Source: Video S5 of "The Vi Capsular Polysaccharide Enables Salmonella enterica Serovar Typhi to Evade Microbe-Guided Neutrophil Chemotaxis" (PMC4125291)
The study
The authors compare how single neutrophils respond to different gut bacteria (Escherichia coli, Salmonella Typhimurium, Salmonella Typhi) brought close to them, and test what bacterial surface factors and serum complement do in this response.

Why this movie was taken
It is the heat-inactivated serum condition for S. Typhimurium; a companion movie uses the same bacterium with human serum that was not heat-inactivated. Heating destroys heat-sensitive complement proteins such as factor B. An initially quiescent human blood neutrophil is picked up by suction at the tip of a glass micropipette (inner diameter 2–3 µm). S. Typhimurium cells are held by laser optical tweezers and brought stepwise close to it. At the end the neutrophil is released by relieving the suction. Single panel, greyscale transmitted light, no fluorescent marker. No clock or scale bar is visible in the frames supplied, and the frame interval is not stated.

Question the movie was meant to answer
How, if at all, does a human neutrophil respond to nearby S. Typhimurium when the serum has been heat-inactivated?

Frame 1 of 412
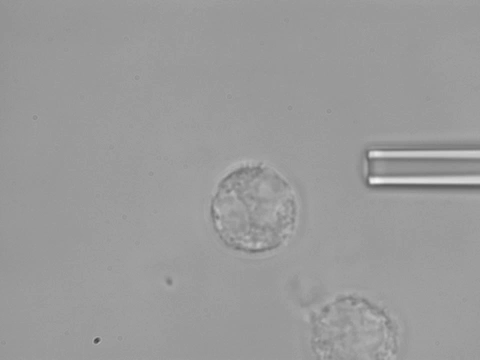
The neutrophil at the centre of the field is quiescent: it is nearly spherical, with no leading edge or protrusion, so its cortical actin is probably holding an even tension all round. Its cytoplasm is packed with granules, and the smoother, paler areas inside are probably lobes of the nucleus. The fine roughness of its outline fits the folded spare membrane that neutrophils draw on to spread or engulf.

A second granular, rounded cell lies nearby, beside a faint out-of-focus body. Of the two small dark bodies away from the cells, the sharper one lies at the same place in companion movies and is therefore dirt in the optics; the other could be a loose *Salmonella*, though nothing here identifies it. The micropipette is still empty and clear of both cells, so nothing has been tested yet.

In other work, neutrophils detect chemoattractants through G-protein-coupled receptors and answer with local actin assembly, pushing a pseudopod toward the source. Two cues could come from a nearby bacterium: formyl peptides it releases itself, and C5a, cut from serum C5 when complement is activated on its surface. The alternative pathway needs factor B to build its convertases, and heating destroys it. Presenting a bacterium without contact therefore asks whether this cell can sense *S*. Typhimurium at a distance when complement is disabled.

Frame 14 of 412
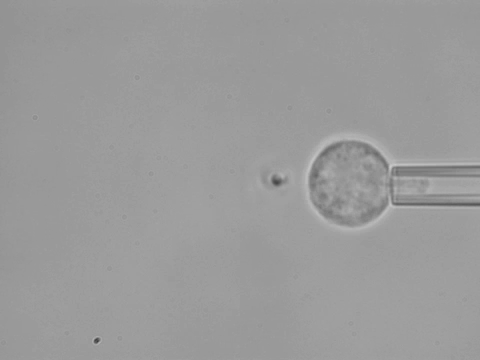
The neutrophil is now held at the pipette and still shows no sign of having sensed the bacterium. Its cortex keeps the free surface round, with no bulge or flattening toward the bacterium. Suction has drawn a short tongue of cell into the pipette. This tongue lengthens at most slightly, so cortical tension roughly balances the suction; a strongly contracting cell would probably pull it back.

The trapped bacterium, presumably *S*. Typhimurium, is carried in quickly from about three cell diameters away, then held less than half a cell diameter off, without contact. Small attractants cross such a gap by diffusion in about a second or less, but receptor signalling and actin assembly need longer. With so little time at close range, this lack of response fits absent C5a but does not yet show it.

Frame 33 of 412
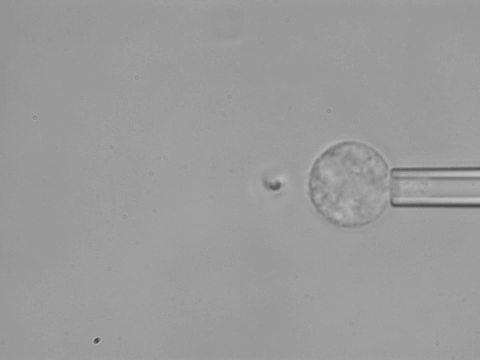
The neutrophil stays quiescent while the bacterium is held about a third of a cell diameter away. The cell builds no pseudopod: its side facing the bacterium keeps the same curvature as the rest. The tongue in the pipette creeps slightly further in, by less than a tenth of its length, so suction is if anything just ahead of cortical tension, the opposite of a contracting cell. The paler interior and fainter rim at the end come from a change of focal level, not from granule release.

The trapped *Salmonella* changes from a compact spot to a small hooked shape and shifts slightly, without approaching, then keeps that shape. It has probably settled as one tilted cell, or as two held together, rather than wobbling with its flagella.

Any formyl peptide it sheds has probably had time to diffuse across, so if it is released, the amount arriving seems too low to trigger visible polarisation. This adds some weight to a missing complement signal, but without a known frame interval a slow response remains possible.

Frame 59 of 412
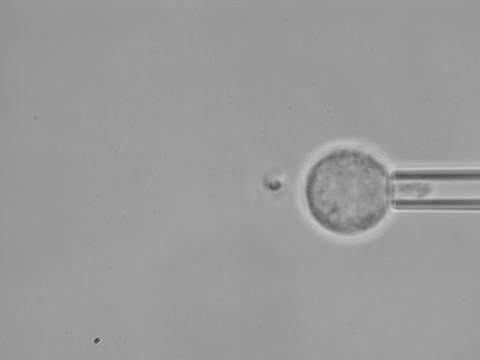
The neutrophil remains quiescent although the bacterium now stays at about a third of a cell diameter for the whole interval. Its cortex keeps a round outline with no lasting bulge toward the bacterium. A faint unevenness there partway through is no larger than its ordinary surface roughness and soon disappears, so it is not a pseudopod. The aspirated tongue, filled with granular cytoplasm, also keeps nearly the same length, so cortical tension still balances the suction. The darker rim and bright halo come from a change of focal level, not from contraction or granule release.

This longer lack of response lends more support to the idea that, without heat-sensitive complement, too little C5a forms for the cell to sense *Salmonella* at this distance. An unresponsive cell would look the same, and nothing yet shows that this one can respond.

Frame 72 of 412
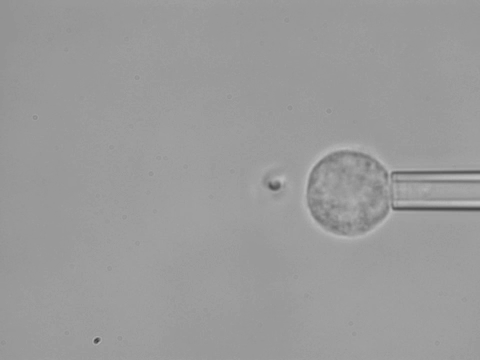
The neutrophil is still quiescent, with the bacterium held about a third of a cell diameter from it. Its cortex stays smoothly rounded, and the side facing *Salmonella* forms no pseudopod. The granular tongue in the pipette fades, but while it can still be made out it reaches about as far in as before, so this is not evidence that the cortex has contracted and pulled it back.

The neutrophil and pipette change in sharpness together while the trapped bacterium looks the same. Either the pipette was raised or lowered, or the objective was refocused; the trap forms at the objective's focus, so the bacterium would travel with it. Both would change the relative height of cell and bacterium, perhaps to level them, so the changed rim and granule texture do not indicate activation or degranulation. The true gap may also include some vertical offset, which makes the in-plane distance a minimum. The lack of response still fits too little C5a reaching the cell, but the cell's ability to respond remains untested.

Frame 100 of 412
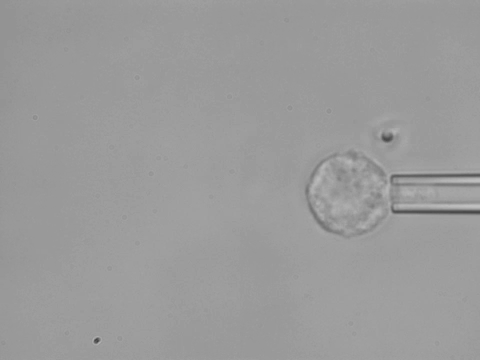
The neutrophil shows no directed response while *Salmonella* is first kept beside its free side, then carried around it by the trap. The bacterium holds its position for most of the interval, is then quickly drawn away and brought to the flank nearer the pipette, now roughly a quarter of a cell diameter off. The neutrophil neither extends toward the original site nor follows the move. Its cortex has slight roughness at the side between the two sites, but this is present before the bacterium reaches the new flank and does not point at it, so it is probably ordinary surface folding.

The granular tongue creeps further into the pipette, by roughly a tenth or a little more, and its granules move inward with it. Suction is therefore slightly outweighing cortical tension; a cell stiffening its cortex on activation would instead draw the tongue back.

Moving the source asks whether another patch of cortex is more responsive. Any attractant gradient would rebuild within about a second, but signalling and actin assembly need longer, so silence at this new site is not yet informative. The long stay at the first site still fits insufficient C5a.

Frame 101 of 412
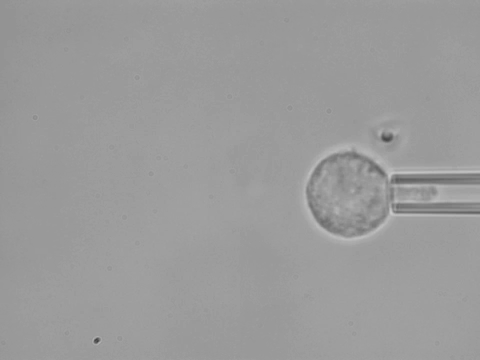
The neutrophil remains quiescent, with *Salmonella* held still at the flank nearer the pipette. Its cortex is round, no pseudopod faces the bacterium, and the slight roughness between the two presentation sites now looks like only a tiny nub. This supports ordinary folded surface membrane, seen at a different level, over the start of a protrusion.

The cell and pipette change contrast together within a single frame while the bacterium looks the same. This fits refocusing that carries the trap with it, or a vertical move of the pipette, so the darker rim and altered granule texture do not show contraction or degranulation. At this level the rounded end of the aspirated tongue is clear, and it reaches about as far into the pipette as before, so cortical tension still appears to balance the suction.

One frame adds almost nothing to the test of sensing at this new site, though the change may have altered the true gap to the bacterium.

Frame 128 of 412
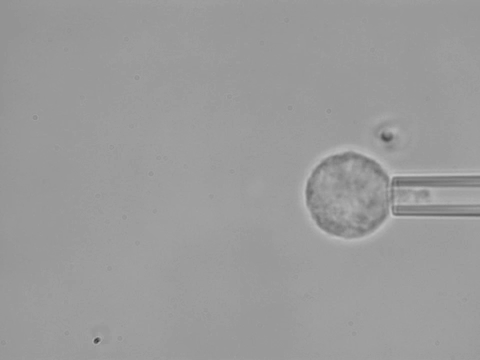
The neutrophil still makes no pseudopod toward *Salmonella*, which stays about a quarter of a cell diameter from the flank nearer the pipette for the whole interval. The tiny nub between the two presentation sites flattens partway through, leaving at most a faint unevenness, so it was not the start of a protrusion.

One thing does change: the tongue of cytoplasm in the pipette stops creeping inward and slowly draws back, losing roughly a sixth to a fifth of its length. Its rounded end and the granules inside it withdraw steadily, so this is real shortening rather than a focus effect. A modest rise in cortical actomyosin tension could cause it, but so could a small drop in suction, and the pressure is not shown. In similar experiments the operator keeps adjusting the suction (PMC3551912). Without a protrusion, it is not evidence of directed sensing.

Other small bodies, possibly free bacteria, pass through the medium without visible effect. The longer silence at this second site again fits too little C5a, though the cell's competence is still untested.

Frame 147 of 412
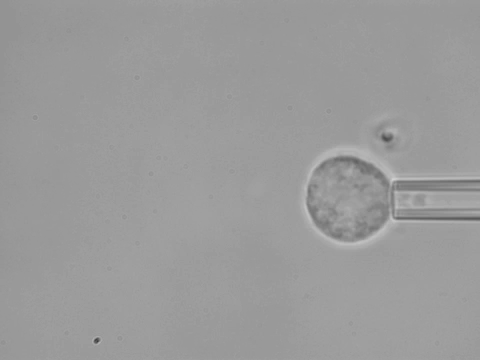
The neutrophil still shows no directed response to *Salmonella*, which stays trapped beside the flank nearer the pipette. Its cortex makes no pseudopod there: the facing side looks at most slightly flattened in some views, the opposite of a protrusion, and this varies with the cell's level.

Cell and pipette shift sideways together, first away from the bacterium and then partly back, while the trapped bacterium stays put. This is the pipette being moved, not the neutrophil crawling away, and it leaves the gap only slightly wider. Their contrast also changes together, so the altered rim and granule texture again do not show degranulation.

The tongue of cytoplasm goes on drawing back, losing perhaps another tenth of its length, though its end is fainter at some levels. Neither cortical contraction nor a suction change can be ruled out. This longer silence fits too little C5a at the cell surface, and any formyl peptide arriving is also too weak to trigger visible polarisation.

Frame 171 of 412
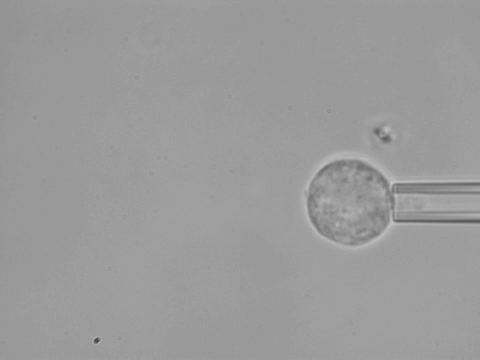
The neutrophil remains unpolarised beside *Salmonella*. Its cortex sends no pseudopod toward the flank where the bacterium is held, and a faint nub at the end is on the free side, away from the bacterium, so it is probably ordinary surface folding. The tongue in the pipette now keeps its length, so the earlier retraction has stopped and does not look like building contraction. Cell and pipette shift together slightly away, widening the gap a little.

The trapped *Salmonella* stays compact for most of the interval, then abruptly becomes a larger, two-lobed body shifted slightly outward. A second bacterium may have fallen into the trap, or a pair or dividing rod may have turned. A newcomer would add to any formyl peptide source, but it has been there too briefly to test the cell.

This further silence at the second site still fits too little C5a, though the neutrophil's ability to respond remains untested.

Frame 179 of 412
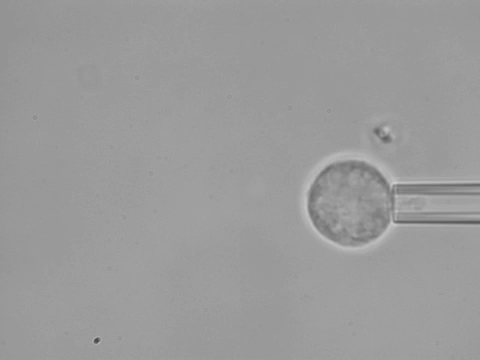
The neutrophil remains quiescent, with *Salmonella* still held off the flank nearer the pipette. Its cortex stays round and sends no pseudopod toward the bacterium. While the cell is at a different level, its outline shows shallow scalloping distributed around the free surface, with no bias toward *Salmonella*. This fits folded spare membrane better than local actin-driven protrusion. The faint nub on the free side is still visible among these folds for part of the interval, then hidden when the cell is seen at a level with a dark rim and halo.

The aspirated tongue keeps its length, and its rounded end is clear at several levels, so cortical tension still balances the suction. Cell and pipette switch contrast together and back while the bacterium does not, so the granule texture again gives no sign of degranulation.

The trapped *Salmonella* keeps its two-lobed form, so that change was lasting, though one dividing rod and two cells still look alike. The interval is too short to test whether the possible extra bacterium matters.

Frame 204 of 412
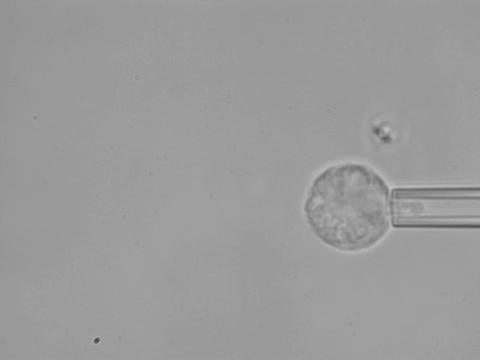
The neutrophil still has not polarised toward *Salmonella*, which the trap holds in place, two-lobed as before. The cortex on the facing flank keeps its curvature and sends out no pseudopod. Cell and pipette drift together slightly away, so the small widening of the gap is not the cell retreating.

The neutrophil does show a low nub on its free side, roughly opposite the pipette, through the later part of the interval. It points away from the bacterium and does not grow clearly, so it is probably folded surface membrane, perhaps the same fold seen earlier, though a weak, undirected ruffle is possible. The tongue in the pipette keeps its length, so cortical tension still balances the suction. The coarser granule texture comes with a change in cell level and does not show degranulation.

Longer exposure to the possible extra bacterium has therefore not triggered visible sensing, which again fits too little C5a, with the cell's competence untested.

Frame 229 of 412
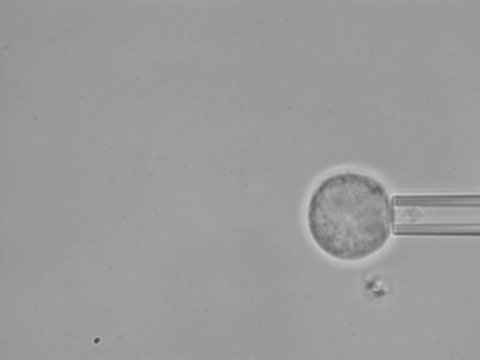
The neutrophil stays round and unpolarised while the trap withdraws *Salmonella* from the second site, carries it round the free side at up to about two and a half cell diameters, and brings it to the opposite flank near the pipette. It is now held slightly closer, about a quarter of a cell diameter off. The cortex neither extends after the departing bacterium nor bulges toward it at the new site. Cell and pipette move together slightly toward the bacterium, so this approach is not crawling.

The tongue keeps its length throughout removal and return, so cortical tension shows no sign of depending on the bacterium being near. The free-side nub fades as the cell's level changes, with the darker rim and halo, so whether that membrane fold truly flattened is unclear.

A third patch of cortex is now being tested, which makes one locally insensitive region a less likely explanation for the earlier silence. Its exposure is still too short to count as further evidence of insufficient C5a.

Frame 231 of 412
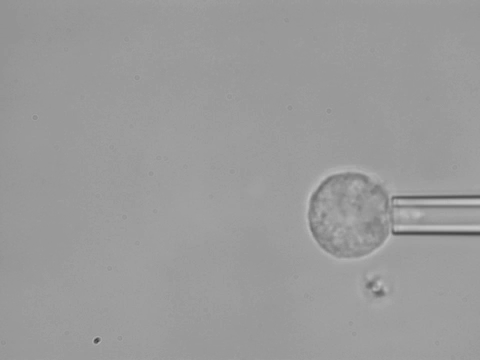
The neutrophil remains quiescent, with *Salmonella* held still about a quarter of a cell diameter from the third site. Its cortex stays round there and sends out no pseudopod. The aspirated tongue reaches about as far into the pipette as before, so cortical tension still balances the suction.

Cell and pipette reverse contrast together over these two frames while the bacterium looks the same, which fits refocusing that carries the trap with it, or a vertical move of the pipette. The coarser granules and thinner rim therefore do not show degranulation or contraction. At this level the membrane beside the pipette, on the side away from the bacterium, looks uneven, probably from surface folds. The free side shows no distinct nub even with the granules sharp, which hints that the earlier fold has flattened, although the level may differ.

So short an exposure adds almost nothing to the test of sensing without heat-sensitive complement.

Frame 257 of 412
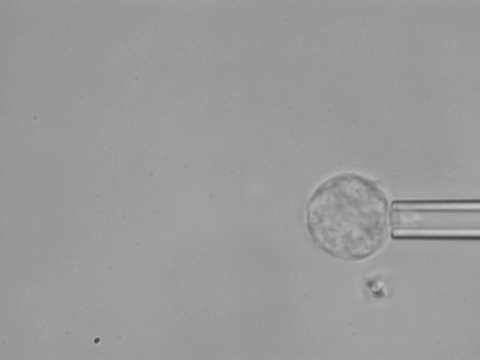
The neutrophil still does not polarise toward *Salmonella*, although the bacterium stays trapped off the third site throughout. The cortex facing it keeps its curvature and forms no pseudopod. Cell and pipette move together slightly toward the bacterium late in the interval, so the gap narrows to about a fifth of a cell diameter without any crawling.

The surface is uneven on the opposite side, beside the pipette: small, shallow bumps persist there through most of the interval, then become less distinct as the cell's level changes. They do not grow into a protrusion and point away from *Salmonella*, so they are probably folds of spare membrane, though weak, undirected ruffling is possible. The aspirated tongue keeps its length, so cortical tension still balances the suction.

This longer silence makes a locally insensitive patch of cortex less likely and again fits too little C5a. Any formyl peptide arriving also seems insufficient, but the cell's competence is still untested.

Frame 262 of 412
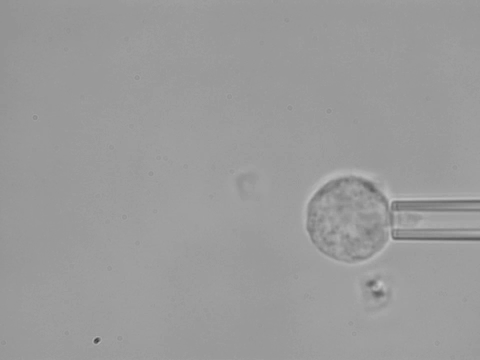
The neutrophil remains quiescent, with *Salmonella* held about a fifth to a quarter of a cell diameter from the third site. Its cortex keeps the same curvature there and forms no pseudopod. The tongue in the pipette keeps its length, most clearly when its darker tip comes into view, so cortical tension still balances the suction. Cell and pipette again change contrast together, so the darker rim and granules show a different level, not degranulation.

A faint, out-of-focus body becomes visible off the free side, roughly half a cell diameter or more away. It may be a loose bacterium or a platelet drifting through another level, and the neutrophil does not extend toward it. A faint outline also appears beside the trapped *Salmonella*, away from the neutrophil; another particle may be nearing the trap, but this is uncertain.

So short an interval adds little to the case for insufficient C5a.

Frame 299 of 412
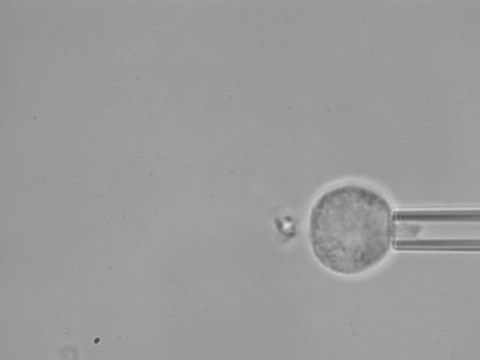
The neutrophil remains quiescent as *Salmonella* is presented more closely, first at the third site and then on the free side opposite the pipette. At the third site the trap abruptly brings the bacterium to only about a tenth of a cell diameter from the cortex, keeps it there for about two frames, then backs it off to about a fifth. In the same step the trapped body changes from two-lobed to compact and bright-centred, so it has probably rotated, or another cell has joined it. Cell and pipette drift together toward it, which narrows the gap a little more without crawling.

After the close approach the facing cortex looks slightly angular, but it is rounder again when the cell's level changes, while the bacterium is still there. This is probably surface folding, though a weak, brief ruffle cannot be excluded. The tongue keeps its length, so cortical tension still balances the suction.

The trap then carries *Salmonella* quickly around to the free side, about a sixth of a cell diameter off. Long silence at the third site, even at this closer range, again fits too little C5a. The free side has only just been re-exposed, so its lack of response says little yet.

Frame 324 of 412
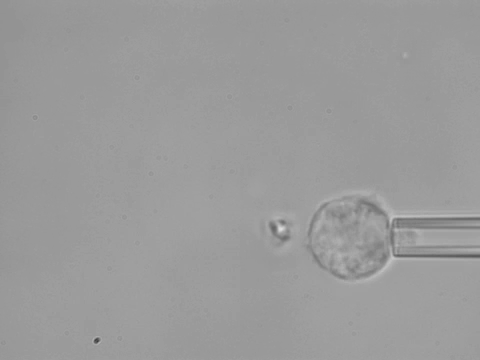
The neutrophil still does not polarise, although *Salmonella* now stays off its free side, opposite the pipette, for the whole interval. A tiny nub does show on the facing cortex, slightly to one side of the bacterium, but it does not lengthen. It lies where a nub was seen before the bacterium was brought to this side, so it is probably the same surface fold rather than a directed pseudopod.

Late on, a thin, uneven fringe of membrane appears on one flank beside the pipette. It could be a weak ruffle, but it points away from *Salmonella* and sharpens as the cell's level changes, so spare membrane folds explain it better.

The tongue keeps nearly the same length, so cortical tension still balances the suction. The trapped bacterium shifts slightly outward, widening the gap to about a fifth of a cell diameter. This longer silence at a fourth patch of cortex again fits too little C5a, with the cell's competence still untested.

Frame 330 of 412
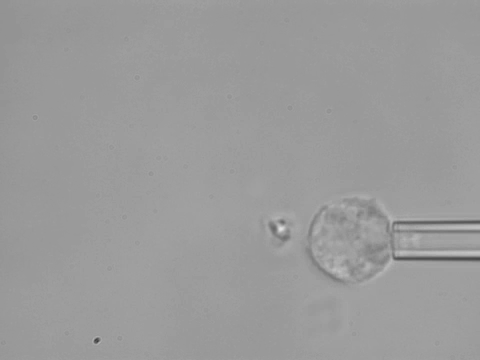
The neutrophil remains quiescent, with *Salmonella* held about a fifth of a cell diameter off its free side. The facing cortex forms no pseudopod: the tiny nub there stays short and is hard to make out by the end. The uneven membrane fringe on the flank beside the pipette is visible at the start, obscured while the cell sits at another level, then visible again without clear growth. It therefore probably persists as surface folds, although a weak ruffle facing away from the bacterium is still possible.

Cell and pipette move slightly sideways together, so this is not crawling. The tongue keeps its length while its end is clear, so cortical tension still balances the suction.

A faint, out-of-focus body drifts in near the opposite flank, perhaps a platelet or a loose cell at another level, and the neutrophil does not extend toward it. So short an interval adds little to the case for insufficient C5a.

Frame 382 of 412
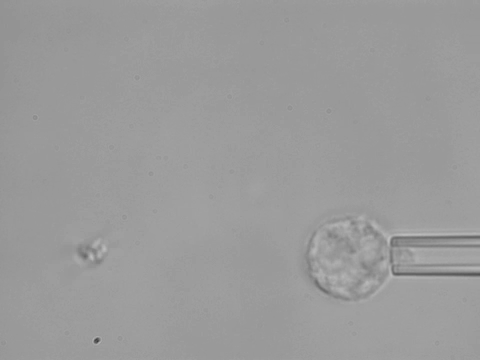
The experimenter now tests contact as well as distant sensing, and the neutrophil neither engulfs nor retains *Salmonella*. The trap presses bacteria to, or almost to, the free-side cortex about nine times, each for one to four frames. Between touches they are drawn back by up to about half a cell diameter, and finally more than two. After the first touch the trapped body streaks away and only faint specks show for several frames before a larger, irregular cluster appears, so the trap probably lost some bacteria and gathered others, or changed level.

At several touches the cluster spreads or tilts against the cortex, which supports real contact, although a vertical offset could still make some near misses. Each time it leaves with no lasting tether, cup or bacterium on the facing surface.

In other work, 56°C serum left no C3b on zymosan but as much IgG as untreated serum, and most neutrophils still engulfed it, some only after prolonged contact (PMC3551912). Here IgG may be too sparse, or the touches too brief, for Fc receptors to hold on.

The aspirated tongue shortens by roughly a tenth, a weak change that could be suction or tension. The cell's competence remains untested.

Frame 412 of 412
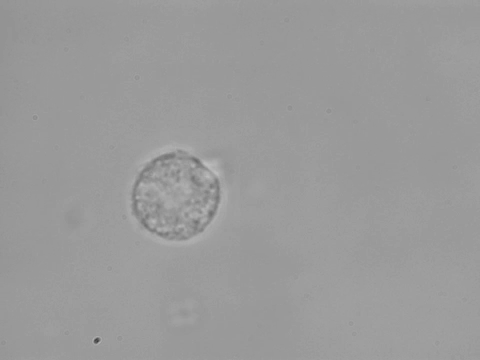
The neutrophil is released still rounded and unpolarised, ending the test without visible activation. The trapped *Salmonella* leaves view first; the cell then drops away from the pipette, staying linked to the pipette mouth by a short strand for a few frames, and comes free, spherical and granular, with no leading edge or spreading. A short nub remains on the side that faced the pipette, then looks lower and fainter by the end. Its continuity with the strand makes it the aspirated tongue, probably drawn back as cortical tension rounds the viscous cell, not a pseudopod, although focus differences contribute to its fading. No bacterium is visible on the released cell.

The whole movie fits a need for heat-sensitive complement in sensing *S*. Typhimurium at a distance, probably through C5a. This cell's competence was never tested, so the conclusion rests on comparison with the unheated-serum movie.

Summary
Neutrophils sense chemoattractants through G-protein-coupled receptors and answer with local actin assembly, pushing a pseudopod toward the source. Bacteria can supply formyl peptides directly, and complement activated on their surface can supply C5a. Heating destroys factor B, so the alternative pathway should make little C5a here.

The neutrophil starts round and granular (frame 1) and is held at the pipette from frame 2. *Salmonella* is then presented without contact at four patches of cortex: the free side to about frame 92, the flank nearer the pipette from about 99 to 211, the opposite flank from about 222 to 292, and the side opposite the pipette again from about 294 to 338. The gap is mostly a third to a sixth of a cell diameter, briefly about a tenth (279–280), and no directed pseudopod forms. Between 339 and 380 the bacteria are brought to, or nearly to, the cell about nine times and leave without being captured. The released neutrophil is still rounded and unpolarised (frame 412), so its cortex has probably kept a resting tension that rounds the cell.

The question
This neutrophil shows no visible directed response to nearby *S*. Typhimurium in heat-inactivated serum. Frames 33–72, 101–204, 231–291 and 299–330 show no pseudopod on the cortex facing the bacterium, frames 339–382 show no capture at near-contact, and frame 412 shows no later polarisation. In the companion movie with unheated serum, a different neutrophil pushes a broad pseudopod toward *S*. Typhimurium held more than a cell diameter away, early in that movie, and is still polarised after release. The contrast supports a need for something heat-sensitive in serum. It compares one cell per condition, with unstated frame intervals, uncertain vertical gaps and no test that this cell could respond. Neither movie can reveal responses without shape change, such as calcium signals. In similar work with zymosan, heating serum to 52°C abolished chemotaxis as C3b deposition fell, presumably through loss of C5a (PMC3551912). For this movie, C5a remains an inference that needs add-back of factor B.

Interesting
The aspirated tongue lengthens by about a quarter to a third by frames 101–110, then shortens through most of the remaining hold, fastest at about 110–147, to about half its peak by 382. I am confident of this slow rise and fall but not its cause. It spans several bacterial positions without following them, so a drift or adjustment of suction is as likely as a change in cortical tension. Recording pressure, with and without a myosin II inhibitor and with no bacterium, would separate these.

Repeated near-contact does not lead to capture (339–380). In the companion *E. coli* movie, also in heat-inactivated serum, small bodies, probably bacteria, do stay on the surface of a round, released neutrophil. Heat-stable IgG on *S*. Typhimurium may be too sparse, or the touches too brief, for Fc receptors to grip. Confidence is moderate, since some touches may be vertical misses. Longer contacts with IgG-coated and C3b-coated bacteria, in focus, would test this.

Small nubs and fringes appear, mostly away from *Salmonella* (171–208, 231–254, 308–330). They are probably folds of spare membrane, but could be weak ruffling; confidence is low because focus changes. Imaging F-actin and membrane through depth, with and without bacteria, would distinguish them.

